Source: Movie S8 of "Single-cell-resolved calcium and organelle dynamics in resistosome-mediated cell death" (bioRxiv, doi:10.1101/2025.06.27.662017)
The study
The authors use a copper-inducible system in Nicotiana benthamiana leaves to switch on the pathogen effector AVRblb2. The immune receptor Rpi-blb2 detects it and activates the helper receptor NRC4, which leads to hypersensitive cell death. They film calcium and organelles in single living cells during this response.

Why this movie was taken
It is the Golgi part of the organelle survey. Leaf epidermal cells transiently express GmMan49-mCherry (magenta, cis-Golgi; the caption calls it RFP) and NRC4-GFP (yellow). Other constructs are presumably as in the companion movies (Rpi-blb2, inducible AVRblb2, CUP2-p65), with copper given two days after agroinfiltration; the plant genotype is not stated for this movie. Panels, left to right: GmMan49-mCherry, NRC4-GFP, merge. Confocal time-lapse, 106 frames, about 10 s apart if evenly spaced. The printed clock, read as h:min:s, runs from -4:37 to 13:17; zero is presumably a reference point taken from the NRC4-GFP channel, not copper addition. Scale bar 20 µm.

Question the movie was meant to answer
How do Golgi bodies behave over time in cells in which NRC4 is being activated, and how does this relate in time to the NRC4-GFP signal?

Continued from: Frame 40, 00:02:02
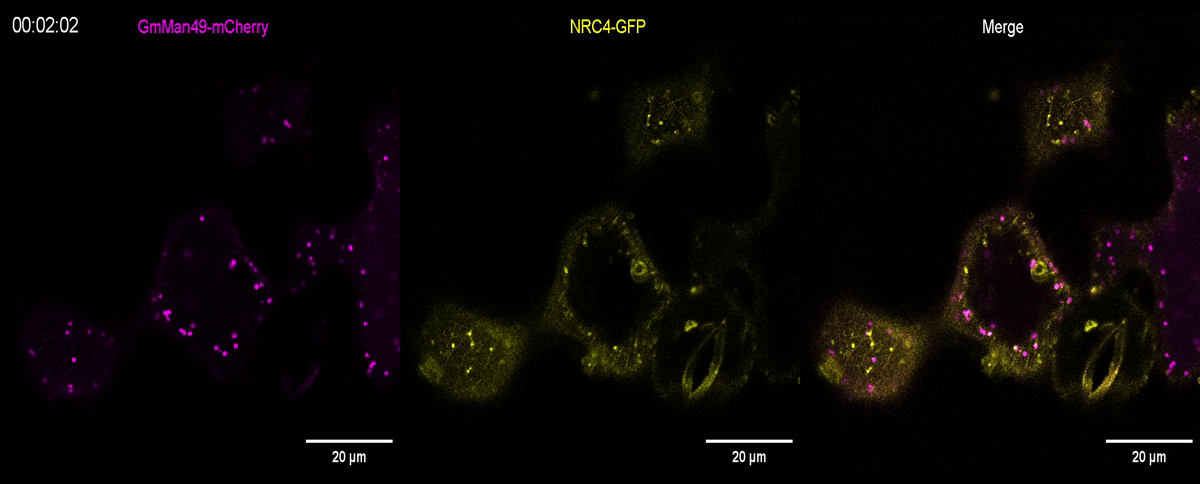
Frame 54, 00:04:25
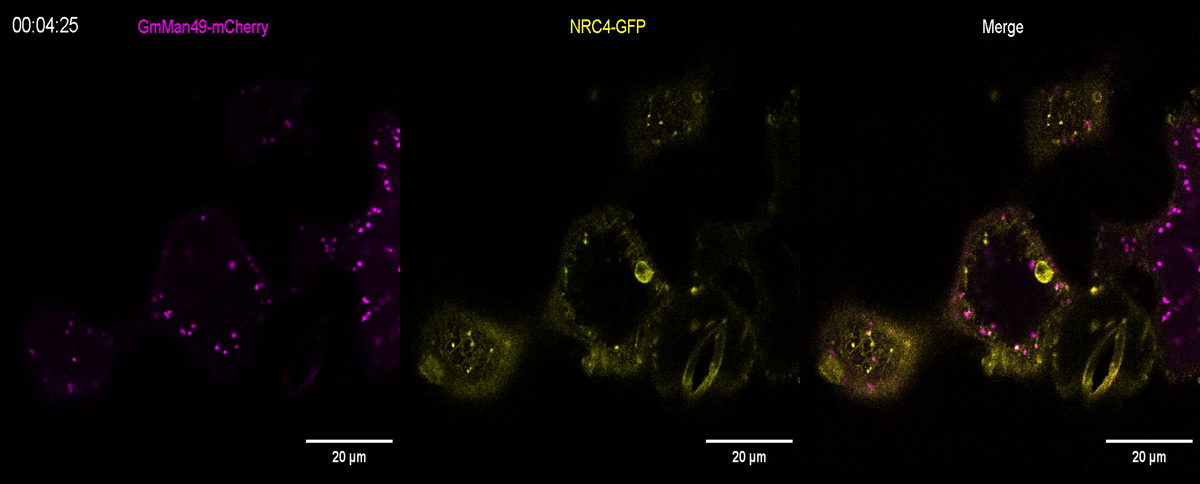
The Golgi arrest now looks lasting in the NRC4-expressing cells: for more than two further minutes, stacks in the left-hand, central and upper cells keep essentially the same positions. In the NRC4-poor right-hand cell, stacks are streaming freely again: they run as a file past the lobe's corner at 3:14, bunch there by 3:34 and spread along its edge by 4:25. This internal control argues against a field-wide loss of streaming. Many arrested stacks are dimmer but still separate and compact, while one beside the rounded body and some at the bottom have brightened, so slow focus drift contributes, probably with some bleaching.

NRC4 puncta persist in place, supporting anchoring, and the upper cell's former filament remains as a row of fixed beads. The central cell's rounded body, a small thin ring at 2:23, regains by 2:53 about the brightness it had before zero, so a change of focal depth explains it without NRC4 collecting there. In the left-hand cell, small dark gaps open among the puncta from about 2:33, perhaps swelling compartments that exclude cytosol. Similar gaps open in arrested cytoplasm in this study's mitochondria movie, so they may belong to the response.

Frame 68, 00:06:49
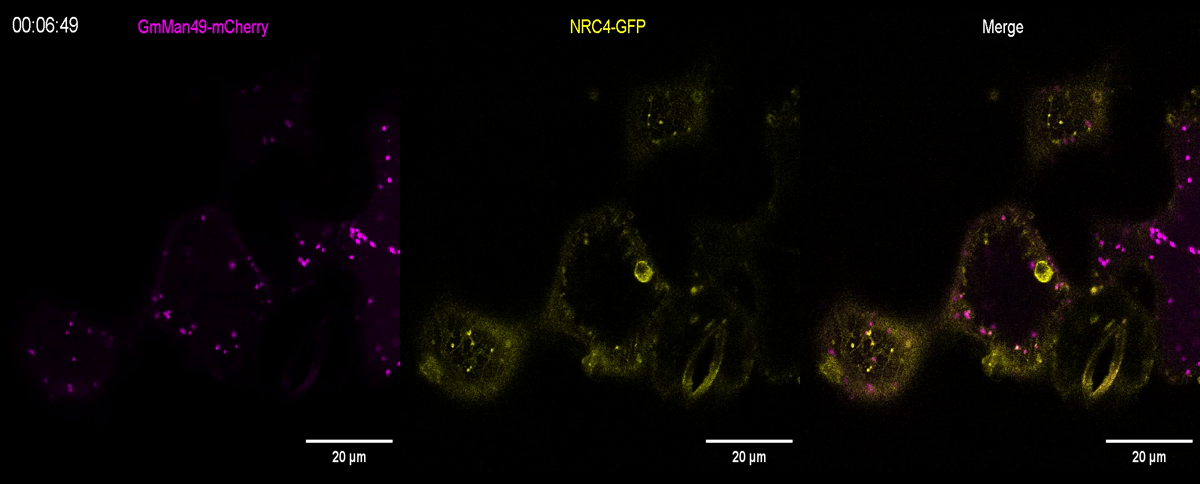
The NRC4-expressing cells remain locked in Golgi arrest, now nearly seven minutes after zero, yet they have not lost compartmentation. Stacks in the left-hand, central and upper cells keep almost the same positions and stay separate and compact, though many are dimmer. The central cell holds its outline and its vacuole still excludes NRC4-GFP, so transport has failed well before any visible tonoplast rupture or cell collapse. NRC4 puncta also stay in place without obvious growth, so activation visible at this scale seems to have plateaued.

The NRC4-poor right-hand cell keeps its actomyosin transport working: stacks gather at its lower end by 5:17, spread out again, and by 6:49 line up about 12 µm from the lobe's corner into the main body, probably along an actin bundle.

The rounded body keeps a steady brightness, which again argues against NRC4 building up on it. The left-hand cell's dark gaps persist without clear expansion.

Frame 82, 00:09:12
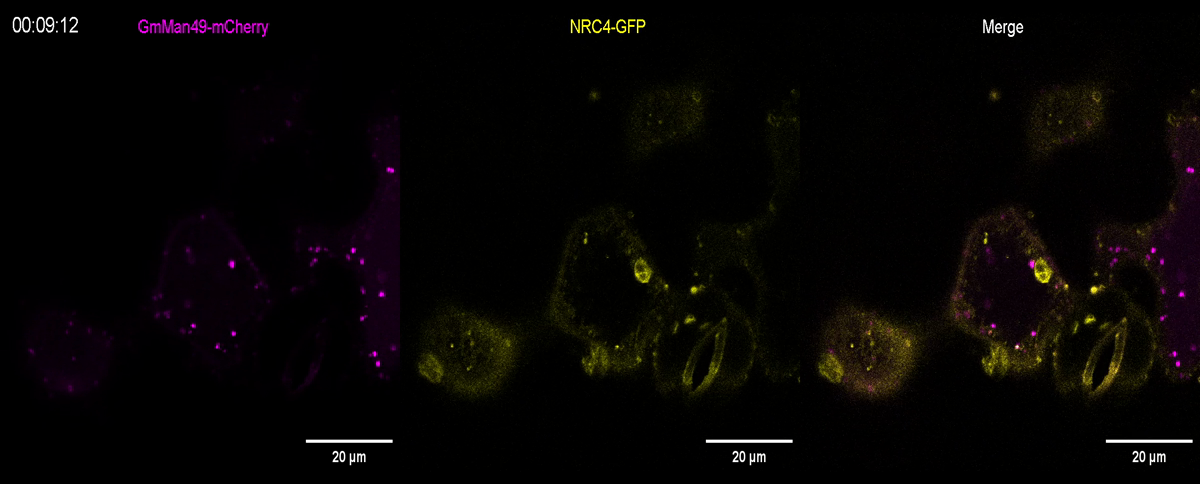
The NRC4-expressing cells stay in Golgi arrest while their stacks and NRC4 puncta fade from view, most likely because the optical section has drifted. In the left-hand and upper cells most of the fixed stacks dim gradually, without moving. In the central cell those along the left flank dim, but the stack beside the rounded body and one or two at the bottom stay bright or brighten in their old places, and a new faint group comes up inside the cell's outline without any streaming to bring it. Some stacks losing focus as others gain it fits a shift in depth, with bleaching as a second contribution; loss of Man49 or disassembly is not needed. The right-hand cell's streaming stacks remain bright, packing its lower edge by 8:00 and thinning by 8:51.

NRC4 puncta also thin out in the left-hand and upper cells, mostly after 7:40, leaving a more even haze. Plastid-like bodies in the left-hand cell and guard cells sharpen in the same period, so these spots too have probably left focus. The left-hand cell's dark gaps become indistinct with them. The central vacuole still excludes NRC4-GFP and the cell keeps its outline, so collapse has not begun.

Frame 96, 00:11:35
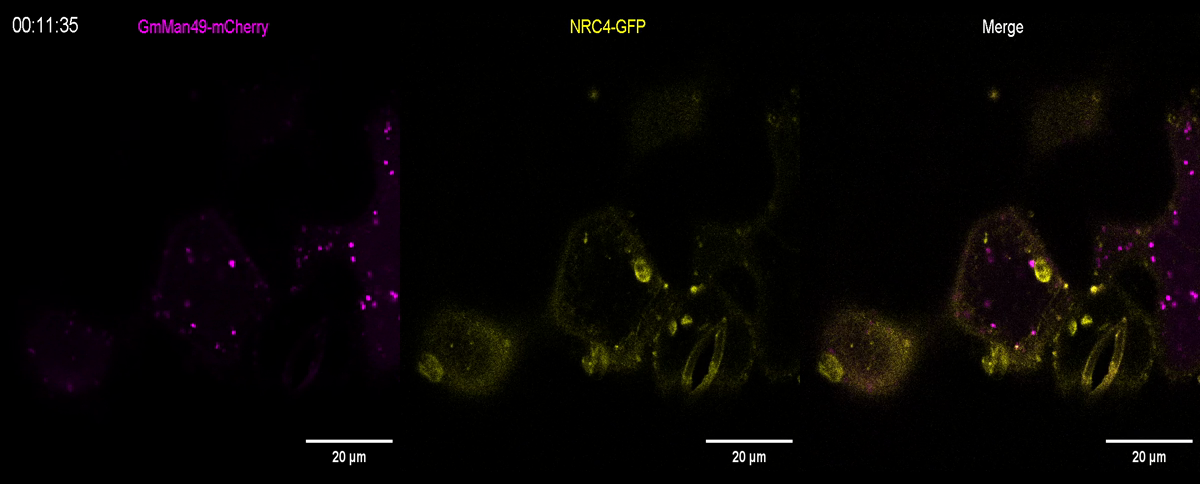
The NRC4-expressing cells remain arrested but intact, and what changes is mainly which depth of them is seen. In the central cell, the bright stack beside the rounded body and a few along the bottom hold their places and much of their brightness, those on the left flank stay faint, and stacks that were dim or unseen deeper inside the outline are now clear. Bleaching alone should dim all arrested stacks by a similar fraction and could not brighten any. Focal drift therefore explains most of the difference, and nothing here shows stacks losing Man49. The left-hand and upper cells keep only faint remnants, still in their old positions.

NRC4 puncta also thin further in those two cells, leaving haze, but the central cell's fixed pair near its upper left persists, so the puncta are not dispersing everywhere. Plastid-like bodies in the neighbouring guard cell sharpen by 11:15, again fitting a change of depth.

The central vacuole still excludes NRC4-GFP, arguing against tonoplast rupture. The NRC4-poor right-hand cell keeps streaming: its stacks pack into a file along the main body at 10:24, cluster in the lobe by 11:15, then spread again.

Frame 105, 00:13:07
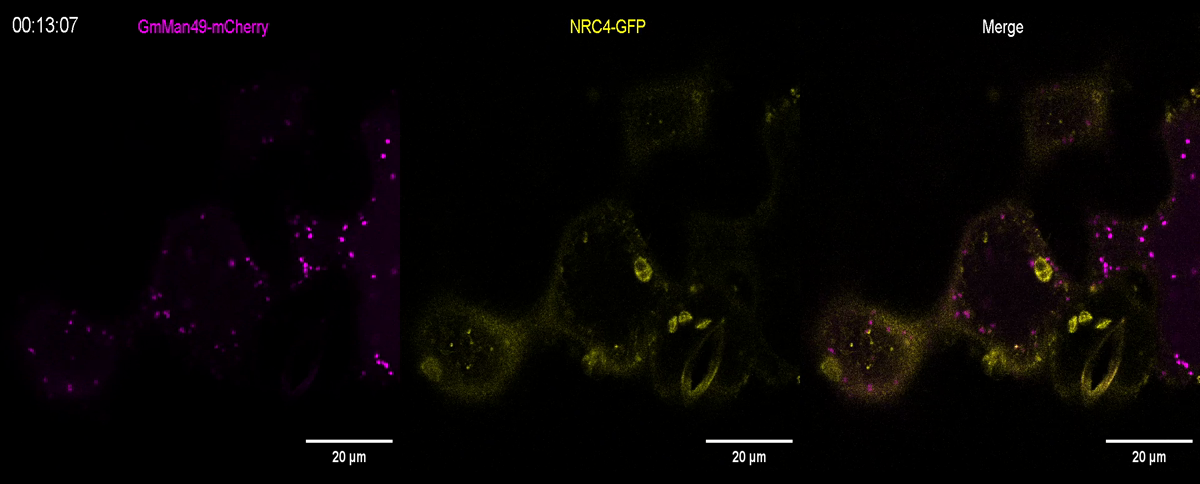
The NRC4-expressing cells still have many of their Golgi stacks, so what holds here is the arrest, with no evidence of wholesale Golgi loss. Until 12:47 the visible stacks in the central cell stay fixed. By 13:07 separate, compact stacks show again in the left-hand, central and upper cells, including a group on the central cell's left flank and a file below the rounded body. They reappear in the positions they held early in the arrest, while the deeper stacks fade, and NRC4 puncta return in the left-hand cell at their old sites, mostly apart from the stacks. Guard-cell plastids sharpen and the pore's outline changes in the same step. The optical section has therefore moved back toward its earlier depth, which explains this better than resumed streaming or rapid reassembly, and the arrested stacks and puncta persisted out of view.

The central vacuole still excludes NRC4-GFP, so the tonoplast appears intact. The NRC4-poor right-hand cell keeps streaming, clumping stacks low in its main body at 11:45 and clearing them by 12:06.

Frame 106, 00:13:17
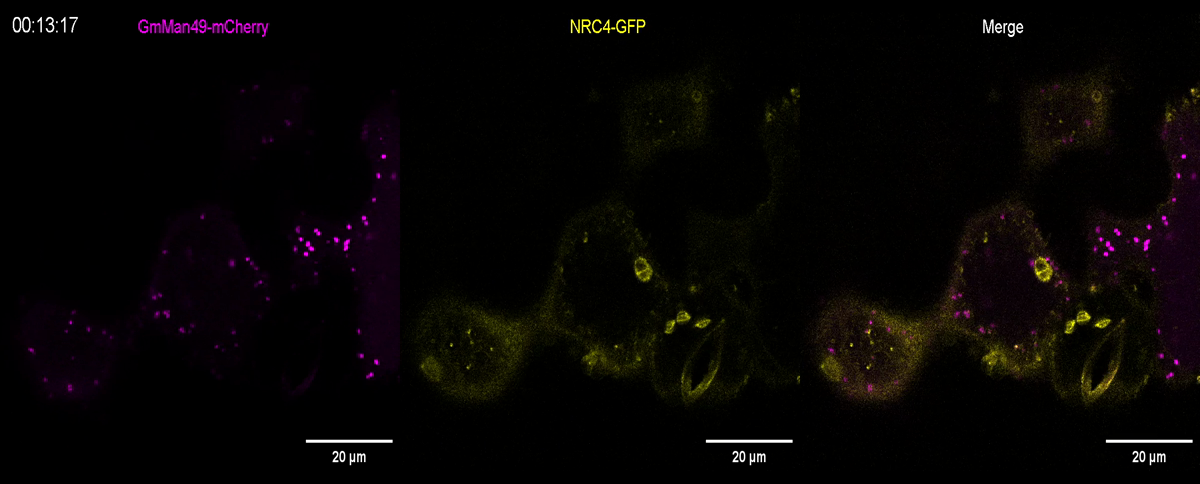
The NRC4-expressing cells end the movie still in Golgi arrest. The stacks that reappeared ten seconds ago in the left-hand, central and upper cells hold almost exactly the same places, including the central cell's left-flank group and the file below its rounded body, so they had not resumed streaming. In the same ten seconds the NRC4-poor right-hand cell regroups about a dozen stacks in its lobe, so actomyosin transport still works there.

NRC4 puncta persist, mostly apart from stacks. The rounded body now shows a bright bar across its core and resembles the guard-cell plastids, which strengthens the plastid reading.

Overall, the stacks stalled shortly before NRC4 puncta became visible and stayed compact for 13 minutes, with the central vacuole still excluding NRC4-GFP. Transport therefore fails early. Loss of actin tracks is the best-supported cause, since LifeAct cables break up at about this stage in this study's actin movie, but neither actin nor calcium was labelled here; cell collapse is not captured.

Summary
Plant Golgi stacks normally ride actin, pulled by myosin, through the thin cytoplasm around the vacuole. From -4:37 to about -0:41 they did so here: stacks regrouped within 10 to 20 s, and the central cell extended, branched and withdrew a strand across its vacuole while NRC4-GFP stayed mostly diffuse. Between -0:31 and -0:20, stacks in three NRC4-expressing cells stopped almost together, and they were fixed by zero. NRC4 then reorganised: faint filaments from about -0:20 in the left-hand cell, its first spot at zero, and puncta by 0:10 there, from 0:20 to 0:40 in the central cell and 0:41 to 1:01 in the upper cell. One filament in the upper cell turned into a row of beads. Puncta and filaments held their places, probably anchored at membrane. Activated NRC4 is thought to admit calcium, and actin cables break up at about this stage in this study's actin movie; either could stop transport, but neither was imaged here. The NRC4-poor right-hand cell slowed for about two minutes, with its lobe nearly still from 0:10 to 1:01, then streamed to the end. Arrested stacks stayed separate and compact through 13:17. Their apparent loss around 9:12 to 12:57 was mostly focal drift: deeper stacks brightened as others faded, and the originals returned in place at 13:07. The central vacuole still excluded NRC4-GFP, so the movie ends before visible tonoplast rupture or collapse.

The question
The movie answers this partly. Golgi bodies change from stop-and-go streaming to lasting arrest without visible fragmentation or fusion. Frames before -0:41 show streaming, -0:31 to 0:00 the stall, 0:10 to 1:32 the puncta and filaments, and 2:02 to 13:17 the sustained arrest. The stall leads visible puncta by about 30 s in the first cell and by a minute or more in the upper cell, but smaller NRC4 assemblies could be active earlier. The NRC4-poor neighbour, still streaming at 13:17, links lasting arrest to NRC4 expression, though it is one cell and may also lack Rpi-blb2 or the effector. No inactive-NRC4 control is shown, stack brightness is confounded by focus and bleaching, and Golgi secretion is not measured.

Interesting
1. Three NRC4-expressing cells stop their Golgi within about 20 s of each other, although their puncta appear up to a minute apart, and the NRC4-poor neighbour slows at the same time but recovers. A signal may pass between cells, for example calcium, with NRC4 needed to make the arrest permanent. The timing is fairly sure; the signal is a guess, and shared timing of copper induction could also synchronise the NRC4 cells. A calcium reporter with a Golgi marker across mosaic tissue would test it.

2. NRC4 forms filaments before or with its puncta, and at least one filament becomes beads. Most puncta lie apart from Golgi stacks, with more overlap than chance only clearly in the central cell, and several sit toward the vacuolar side of the cytoplasm. The separation is fairly sure, the membrane identity is not. Plasma-membrane, tonoplast and cytoskeleton markers in fast z-stacks would show what the filaments follow.

3. A rounded body about 5 µm across, probably a plastid, keeps a bright NRC4-GFP-channel rim beside the central vacuole from -3:46, before any puncta, and does not brighten lastingly when NRC4 activates. The rim could be NRC4 at its envelope, packed cytosol or autofluorescence. Similar signals in guard cells make autofluorescence a serious possibility. Spectral or lifetime imaging, a plastid marker and leaves without GFP would decide.

